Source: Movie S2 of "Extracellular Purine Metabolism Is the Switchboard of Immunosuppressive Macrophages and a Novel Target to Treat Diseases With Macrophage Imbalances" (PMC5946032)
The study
The authors grow macrophages from human blood monocytes with GM-CSF or M-CSF, activate them with different stimuli, and test how they affect CD4+ T cells from the same donor, with attention to CD39 and CD73, surface enzymes that break down extracellular nucleotides.

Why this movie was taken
It is one of two example movies of a T cell meeting a macrophage. The macrophage was differentiated with M-CSF for 7 days, activated with LPS + IFNγ for 2 days, loaded with a T cell-stimulating CD3 antibody, and is CD39+CD73−. Green: antibody staining of CD39 on the macrophage. Pseudocolour: Fluo-4, a calcium sensor loaded into the T cells (colour range not shown in the movie). Both are overlaid on brightfield. Single panel, 40× objective, 25 °C, one frame per min, 43 frames; printed clock −5 to 37 min, with zero at the initial T cell–macrophage contact. No scale given.

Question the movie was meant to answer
How is macrophage CD39 distributed relative to the contact with a T cell, and how does T cell calcium behave over time?

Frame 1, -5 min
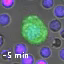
A human macrophage, activated with LPS + IFNγ, sits among resting-size CD4+ T cells from the same donor. Its bound anti-CD3, probably held by Fc receptors, can crosslink the T cell receptor of any T cell that touches it. In T cells generally, this triggers PLCγ and IP3, calcium release from the ER and then entry through Orai channels; released ATP can boost that entry through P2X receptors. CD39 cuts ATP and ADP to AMP, but this macrophage lacks CD73, the enzyme that would turn AMP into adenosine. Where CD39 sits relative to the contact therefore bears on how locally the macrophage could remove ATP.

Five minutes before contact, the macrophage is rounded and unpolarised: CD39 staining is mottled over its whole surface, with no clear cap facing any neighbour. The nearest T cells are round and still separated from it by a gap. Most share a similar Fluo-4 level, probably resting calcium, while a few farther away read differently, perhaps from spontaneous activity, earlier contacts or uneven dye loading. Fluo-4-range signal over the macrophage's centre could be dye uptake, autofluorescence or an overlying T cell. One shrunken, irregular neighbour without Fluo-4 signal is probably dying or dead.

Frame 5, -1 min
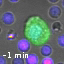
The two T cells nearest the macrophage have almost closed the gap to its lower edge, but their receptors have apparently not been engaged by the bound anti-CD3. Both remain round, and their Fluo-4 signal changes no more than it flickers from minute to minute, so calcium is still at its pre-contact level. Neither cell shows a leading edge or uropod. At 25 °C they probably arrive by drift and chance contact rather than by crawling.

The macrophage still carries CD39 all around its surface, with no lasting enrichment toward either approaching cell. The Fluo-4-range signal over its centre moves with it as it shifts slightly, which favours signal within the macrophage over a loose T cell lying on top, though an attached cell remains possible.

A small, irregular body nearby holds a concentrated, fluctuating Fluo-4 spot. It is probably a dying cell or fragment with uncontrolled calcium or trapped dye, not an activated T cell.

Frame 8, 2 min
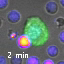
The T cell that reaches the macrophage switches on calcium signalling almost at once. Its Fluo-4 rises at first contact (0 min), is highest at 1 min and remains far above the pre-contact level at 2 min, with a slightly smaller bright core. This speed fits T cell receptors crosslinked by the macrophage-bound anti-CD3, with ER release probably giving way to Orai entry, though one frame per minute cannot separate the two phases. The other nearby T cell drifts away with its calcium unchanged, and no other neighbour shows a comparable rise, so the trigger needs contact; a widely diffusing signal such as ATP is unlikely to be enough by itself.

The T cell stays round but now presses against or slightly overlaps the macrophage, so adhesion is probably forming before any obvious spreading. The macrophage's CD39 remains distributed around its surface, with no clear gathering at the contact: T cell calcium rises before any visible CD39 rearrangement.

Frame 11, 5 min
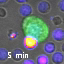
The attached T cell is sustaining its calcium signal. After the slight dip at 2 min, the high-Fluo-4 core enlarges again by 3 min and stays large through 5 min, so that dip was not the start of a return to rest. In T cells generally, ER stores drain quickly, so a plateau this long suggests Orai entry kept going by continued receptor engagement with the bound anti-CD3.

The T cell also holds on as it shifts from the macrophage's flank to its lower end. The macrophage's outline appears to turn the same way, so the pair may be rotating as a unit, with firm adhesion. The contact looks broader and flatter, perhaps early spreading.

A second T cell drifts up to the macrophage's opposite end by 4–5 min, yet its calcium stays low; it may be only grazing or lying at another height. CD39 remains around the macrophage, if anything stronger on the flank away from the activated T cell, but this asymmetry was already present at 2 min.

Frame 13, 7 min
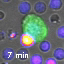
The attached T cell keeps its calcium high seven minutes after contact. Its Fluo-4 core holds and its brightest centre is, if anything, slightly stronger at 6–7 min than at 5 min, though without a colour scale I would call this a plateau rather than a second rise. Receptor engagement by the bound anti-CD3, with Orai entry, is probably continuing. The T cell stays with the macrophage while free neighbours drift in different directions, which supports firm adhesion. Its bright body is now about 1.2 times as wide along the contact as it is deep, having been nearly round at 4–5 min, so it is flattening modestly against the macrophage without spreading out over it.

Another T cell comes up to the macrophage's lower edge by 6–7 min without a calcium rise, and the one at the opposite end also stays low as it shifts away. Apparent proximity is therefore not enough: they may lack real membrane contact, or enough anti-CD3 where they touch.

The macrophage's CD39 still surrounds the cell, strongest on the flank away from the activated T cell. No accumulation appears at the contact, although the overlapping Fluo-4 signal could mask a thin layer there.

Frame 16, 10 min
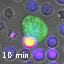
The attached T cell still holds its calcium plateau ten minutes after contact: its high-Fluo-4 core changes only by minute-to-minute flicker and shows no return to rest and no clear oscillation at this sampling rate. Receptor engagement, with Orai entry, is probably still outpacing the pumps that clear calcium. The pair moves only slightly and stays joined while free cells drift past, and the T cell remains compact.

The T cell that had come up to the macrophage's lower edge separates by 9–10 min with its calcium still low, so that encounter was brief or never a productive contact. Two T cells with intermediate Fluo-4 approach from below, but they already had that signal while away from this macrophage, so it cannot have come from touching it here.

The macrophage's stronger CD39 signal on the flank away from the T cell fades by 10 min, leaving a more even, mottled distribution. That asymmetry was therefore probably transient, perhaps from rotation or focus, and is weak evidence for CD39 moving away from the contact. No CD39 gathers visibly beside the T cell.

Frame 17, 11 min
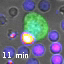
The attached T cell is still signalling strongly eleven minutes after contact. The brightest part of its Fluo-4 core widens sharply over this minute, so calcium is not declining. However, several neighbouring T cells and the macrophage's CD39 brighten slightly at the same step, so part of the gain is probably optical and I would not call it a second rise. Continued receptor engagement with the bound anti-CD3 and Orai entry remain the likely drivers. The T cell swings a little further up the macrophage's flank, and the macrophage's CD39 pattern turns the same way by a similar angle, so the pair rotates as a joined unit.

The T cells with intermediate Fluo-4 remain separate from the macrophage and far below the attached cell's level. One looks slightly higher and a similar cell now lies beside it, so this activity probably has a source other than this macrophage, such as earlier stimulation or uneven dye loading.

The macrophage's stronger CD39 at this step is cell-wide, so it is weak evidence for enrichment on the flank away from the T cell. None gathers visibly at the contact.

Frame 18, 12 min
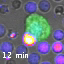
The attached T cell's calcium signal stays at its high point. The brightest part of its Fluo-4 core narrows a little but is still more than twice as large as at 10 min, so the widening at 11 min was not a one-frame flicker. Neighbouring T cells and the macrophage's CD39 also remain slightly brighter, so a common optical gain probably contributes, and a small true increase in calcium cannot be separated from it. T cell and macrophage shift together by about the same amount while free neighbours move in various directions, so adhesion holds. The T cell remains compact.

One T cell with intermediate Fluo-4 moves up to just beneath the macrophage without brightening, so it has probably not yet engaged enough anti-CD3. The other, still clear of the macrophage, brightens a little more at its centre after a smaller step at 11 min. That suggests a slow rise independent of this contact, perhaps from earlier stimulation, although the common gain could contribute. A low-calcium T cell also lies close to the macrophage's upper end without responding.

The macrophage's CD39 remains mottled all around, somewhat stronger along the flank away from the attached T cell, with no visible build-up at the contact.

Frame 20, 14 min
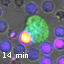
The attached T cell keeps its calcium far above rest fourteen minutes after contact, but the signal may be easing. The brightest part of its Fluo-4 core has shrunk in each frame since 11 min. That could mean slightly less Orai entry as receptor signalling or the driving force weakens, or faster calcium clearance, but the drop is small enough that focus or flicker could explain it. The T cell moves further up the macrophage's flank and stays compact. The macrophage's outline tilts the same way, so the pair probably still rotates as a unit.

The intermediate-Fluo-4 T cell beneath the macrophage remains beside it without brightening. The other one dims slightly by 14 min, so the slow rise I suggested at 12 min did not continue.

The macrophage's stronger CD39 on the flank away from the T cell evens out again, which further weakens the case for directed movement away from the contact. No CD39 accumulates visibly beside the T cell, where overlapping Fluo-4 still limits the view.

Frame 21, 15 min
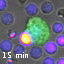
The attached T cell holds its calcium far above rest at fifteen minutes. Its high-Fluo-4 core narrows only slightly, within the usual minute-to-minute flicker, so the possible easing I raised at 14 min is neither confirmed nor reversed. Continued receptor engagement by the bound anti-CD3, with Orai entry, probably still balances calcium clearance. T cell and macrophage shift slightly in the same direction while free neighbours move various ways, so adhesion persists, and the T cell stays modestly flattened without spreading further.

The intermediate-Fluo-4 T cell beneath the macrophage slides along its lower edge without brightening, and a low-calcium T cell drifts closer to that edge and also stays low. Their easy movement suggests that neither has formed a stable, anti-CD3-engaging contact.

The macrophage's CD39 remains mottled around the cell, with no visible build-up or clearing at the contact, so sustained T cell signalling has not yet been accompanied by a clear CD39 redistribution.

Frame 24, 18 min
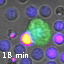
The attached T cell keeps a high calcium plateau through 18 min, but its peak may be easing. The brightest spot of its Fluo-4 core is lost after 15 min and does not return, while the surrounding high-signal core stays about as large. That fits a small drop in Orai entry relative to calcium clearance, with the receptor probably still engaged by anti-CD3, though focus could also lower the peak. The cell's side facing the macrophage looks flatter and tapers along its flank by 18 min, possibly modest spreading, but overlapping signal blurs that edge.

The intermediate-Fluo-4 T cell beneath the macrophage drifts away without brightening, so it never formed a productive contact. The other one, brighter and still separated from the flank by a gap, only fluctuates. A low-calcium T cell comes up to the macrophage's upper end, again without responding.

CD39 stays mottled around the macrophage, with no visible gathering or clearing at the contact.

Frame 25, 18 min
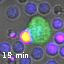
The attached T cell stays on its calcium plateau, still the strongest Fluo-4 signal among the whole T cells, nineteen minutes after contact. Its high-Fluo-4 core narrows slightly, within the usual flicker, so this step neither confirms nor rules out the easing of the peak. Anti-CD3 engagement with Orai entry is probably continuing. T cell and macrophage shift together in the same direction, and the T cell's tapered edge against the flank persists without extending, so the possible spreading remains modest.

The low-calcium T cell at the macrophage's upper end moves away, having never responded. An intermediate-Fluo-4 T cell moves toward the lower flank without brightening, and the brighter one remains separated by a gap, its signal little changed.

The macrophage narrows toward its upper end, perhaps through a small shape change or rotation. Its CD39 remains mottled all around, with no visible gathering or clearing at the contact.

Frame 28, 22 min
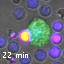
The attached T cell keeps its calcium high about 22 minutes after contact, probably because anti-CD3 still engages its receptors and Orai entry matches clearance. A brighter spot briefly reappears in its Fluo-4 core at 20 min and the core then stays about as large, so the easing I suspected at 18 min is not a steady decline. The T cell remains compact against the flank, with no further spreading.

The brighter intermediate-Fluo-4 T cell closes most of its gap to the macrophage's opposite flank by 22 min. Its signal was already raised before it arrived and changes little, so the macrophage has not clearly triggered it yet. The other intermediate cell moves away from the lower flank, slightly dimmer.

The macrophage's CD39 looks coarser and patchier by 22 min, perhaps from membrane folds or clusters, though sharper focus could do the same. The patches lie all around the cell, with no visible gathering or clearing at the contact.

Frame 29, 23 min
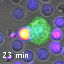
The attached T cell holds its calcium plateau 23 minutes after contact. The brightest spot returns to its Fluo-4 core for this frame, but the macrophage's CD39 and the nearby intermediate T cell brighten at the same step, so part of this is probably optical and it is weak evidence for a renewed rise. Calcium entry sustained by anti-CD3-engaged receptors is still the likely driver. T cell and macrophage shift together, so the attachment holds, and the T cell remains compact.

The brighter intermediate-Fluo-4 T cell stays close to the opposite flank, where only a thin gap or a marginal contact separates it from the macrophage. Its signal barely changes, unlike the sharp rise the attached cell showed on contact, so it still shows no sign of being triggered. The intermediate cell just below it moves nearer and brightens slightly, within its earlier fluctuations.

The macrophage's CD39 forms streaks near its upper end, possibly membrane folds, but remains all around the cell, with no visible gathering or clearing at the contact.

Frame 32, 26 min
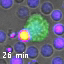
The attached T cell keeps its calcium plateau 26 minutes after contact, with Orai entry driven by anti-CD3-engaged receptors still the likely source. The brightest spot in its Fluo-4 core is gone by 24 min, but the high core behind it stays about as large, which fits steady entry and not a decline. The T cell swings about 10° up the macrophage's flank and then about 25° back toward its lower end. On the return swing the macrophage's CD39 pattern turns by nearly the same angle, so the pair rotates as a joined unit. The T cell remains compact and looks rounder than when it was flattened along the flank.

The brighter intermediate-Fluo-4 T cell moves away from the opposite flank, leaving a clear gap by 26 min, and dims slightly. It never showed a contact-linked rise or held on, so its raised calcium probably has another source. The intermediate cell below it also moves off.

The macrophage's streaked CD39 returns to fine mottling, so any folds were short-lived or focus-dependent. CD39 still surrounds the cell, with no visible gathering or clearing at the contact.

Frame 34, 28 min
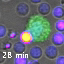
The attached T cell sustains its calcium signal 28 minutes after contact. Its high-Fluo-4 core stays about the same size, so calcium entry through Orai, driven by anti-CD3-engaged receptors, probably still matches clearance. The pair is almost still at 27 min, then the T cell swings slightly back toward the macrophage's lower end by 28 min, moving further than the macrophage's centre does, while the macrophage's surface pattern turns with it. Adhesion therefore holds through a small rotation of the pair. The T cell remains compact.

A low-calcium T cell lies almost against the signalling one, and its Fluo-4 does not rise. Any ATP the active cell may release is therefore not enough to trigger this neighbour, though the movie cannot show whether CD39 helps by removing it. Another low-calcium cell lies above the macrophage's upper end with a gap still between them, and does not respond. The brighter intermediate-Fluo-4 cell stays separated by a clear gap, its signal still raised.

The macrophage's CD39 looks slightly more granular, as it has before, probably from focus or membrane folds. It still surrounds the cell, with no visible gathering or clearing at the contact.

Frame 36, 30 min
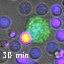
The attached T cell still signals strongly 30 minutes after contact, with calcium entry driven by anti-CD3-engaged receptors probably near balance with clearance. Its Fluo-4 core is unchanged at 29 min and slightly narrower at 30 min, within the usual flicker. The T cell keeps its place against the macrophage and stays compact, while the low-calcium neighbour that lay almost against it edges away without ever responding. That neighbour's easy departure suggests it formed no stable bond with either cell.

The brighter intermediate-Fluo-4 T cell drifts back toward the opposite flank and narrows its gap, yet dims slightly by 30 min. Its calcium therefore does not follow its distance from the macrophage, which supports another source for that signal. The low-calcium cell at the upper end comes close at 29 min, draws back slightly by 30 min and remains unresponsive, so it probably lacks effective receptor engagement.

The mottled CD39 pattern largely keeps its place on the macrophage from one minute to the next, so CD39 patches are not visibly streaming toward or away from the contact, and none gathers or clears there.

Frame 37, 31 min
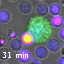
The attached T cell holds its calcium plateau at 31 minutes: its high-Fluo-4 core stays about the same size, so anti-CD3-driven Orai entry probably still balances clearance. T cell and macrophage shift together by nearly the same distance while free neighbours move in other directions, so the bond holds, and the T cell remains compact.

The brighter intermediate-Fluo-4 T cell regains a broader bright centre after dimming at 30 min, with a gap to the opposite flank still visible. This rise without contact again points to fluctuating calcium from another source, though focus could add to it. A low-calcium T cell moves close to the macrophage's lower flank, and another lies almost against the signalling cell. Neither brightens, so calcium activation is still not spreading to close neighbours.

The macrophage's CD39 remains mottled around its surface, with no visible gathering or clearing at the contact.

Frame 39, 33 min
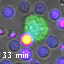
The attached T cell sustains its calcium signal 33 minutes after contact. Its high-Fluo-4 core stays about the same size, and the brightest spot faintly returns at its centre, as it did at 20 and 23 min. Calcium entry driven by anti-CD3-engaged receptors therefore probably remains near balance with clearance.

Between 32 and 33 min the macrophage shifts past the T cell, which barely moves and ends up nearer the macrophage's lower end. The macrophage's CD39 pattern, which usually carries over from one minute to the next, is largely replaced at this step, so the cell has probably rolled or reworked its surface as well as turning. The contact survives, which suggests a bond that can pivot or slide.

An intermediate-Fluo-4 T cell comes almost against the signalling cell from below and dims slightly, so close proximity still does not spread activation. The brighter one moves away from the opposite flank with its calcium still raised.

By 33 min the macrophage's CD39 shows several bright spots, possibly membrane folds or clusters, though focus could produce them. They are scattered over the cell, with none visibly gathered at the contact.

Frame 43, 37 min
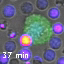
The attached T cell is still signalling at the end of the movie, 37 minutes after contact, though slightly less strongly: the brightest part of its Fluo-4 core narrows at 35 min and stays narrower. Anti-CD3-driven Orai entry may be easing relative to clearance. A shift of focus or illumination across the whole field is an unlikely explanation, because neighbouring T cells stay as sharp and show no matching lasting drop in Fluo-4.

At the same step the macrophage broadens, mainly away from the attached T cell: its outline grows by about a sixth within one minute and by about a quarter by 37 min. Its CD39 signal per area falls by about a fifth and then a third, while the total over the cell falls much less. The cell is therefore probably flattening or spreading, which thins its surface CD39 signal, although this may not account for all of the loss. CD39 remains all around the cell, with no visible gathering or clearing at the contact. Any ATP removal is therefore probably not confined there.

The brighter intermediate-Fluo-4 T cell comes almost against the opposite flank by 37 min. It only regains its 33 min level after a dip, so triggering is not shown. A low-calcium cell brushing the lower flank and the intermediate cell beside the signalling one also stay unresponsive.

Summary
The macrophage triggers sustained calcium signalling in the one T cell that stays attached to it. Its bound anti-CD3 probably crosslinks that cell's T cell receptors, leading to ER calcium release and then Orai entry. CD39 on the macrophage can degrade ATP to AMP, though enzyme activity is not visible here.

Before contact (−5 to −1 min), the responding T cell has low Fluo-4 and the macrophage carries CD39 all around its surface. Fluo-4 rises at contact (0 min), is very bright by 1 min, dips slightly at 2 min and recovers by 3 min. A plateau follows. Its peak is brightest at 11–12 min, partly a field-wide gain, then lower after about 15 min, and the signal is slightly weaker again from 35 min but still high at 37 min. The T cell nestles against the macrophage over the first five minutes, is modestly flattened along the contact from about 6 to 22 min, then looks rounder. T cell and macrophage rotate together, the macrophage's CD39 pattern turning with the T cell. Neighbours come close without a clear contact-linked rise, so activation does not visibly spread. CD39 stays mottled around the macrophage, which broadens at about 35 min while its CD39 signal dims.

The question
The movie answers the calcium half clearly for this one pair: calcium rises within the one-minute sampling interval around contact and stays high for 37 min (−1, 0 and 1 min for onset; 10, 18, 26 and 37 min for the plateau). Without a colour scale, this is relative Fluo-4, not calcium concentration. In other human T cell–macrophage pairs, high sustained calcium marks contacts where CD3 accumulates (PMC5964238).

It answers the CD39 half partly. CD39 surrounds the macrophage before contact (−5 min) and afterwards (10, 18, 26 and 37 min), with no lasting enrichment or clearing at the contact. CD39 beside the T cell is about 1.2–1.5 times that on the opposite rim from 2 to 10 min, where the T cell's halo and Fluo-4 overlap, and about equal to it at 35–37 min. In the companion movie of a similar pair, this ratio reaches about 1.4–1.7 at 24–30 min, so an enrichment that strong and lasting would have shown. A thin layer, a small early excess or local exclusion could still be hidden here. The movie cannot show whether CD39 activity shapes the calcium response.

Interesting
1. Several T cells come close to the macrophage yet do not respond. They may lack true membrane contact, meet too little anti-CD3, or be less responsive. I am confident of the lack of response, unsure of the cause. In superantigen-loaded human cultures most T cells also kept flat calcium (63%, PMC5964238). Confocal imaging with labelled anti-CD3 and a membrane dye, followed by ionomycin, would separate these causes.

2. The signalling T cell only flattens modestly, to about 1.2 times as wide as deep, and rounds up again while calcium stays high. Receptor triggering may exceed integrin-driven spreading, or 25 °C may limit it. The compact shape is fairly certain; the cause is not. Compare 25 and 37 °C, imaging actin and LFA-1, with and without LFA-1 blockade.

3. In the companion movie, the T cell's calcium falls early to a lower level and CD39 later gathers at the contact; here CD39 stays spread out and calcium stays high. Local ATP removal could weaken P2X-supported calcium entry, but this is one pair of each kind and the fall came before the clear enrichment. Confidence is low. Blocking CD39 or P2X receptors across many pairs would test it.

4. The macrophage broadens as CD39 dims at about 35 min, while its neighbours stay sharp and show no matching lasting loss of brightness. It is probably spreading, perhaps prompted by the contact, thinning its surface CD39 signal. Confidence is moderate for spreading, low for the cause. Z-stacks with a CD39-independent membrane marker, compared with macrophages lacking T cell contact, would test this.

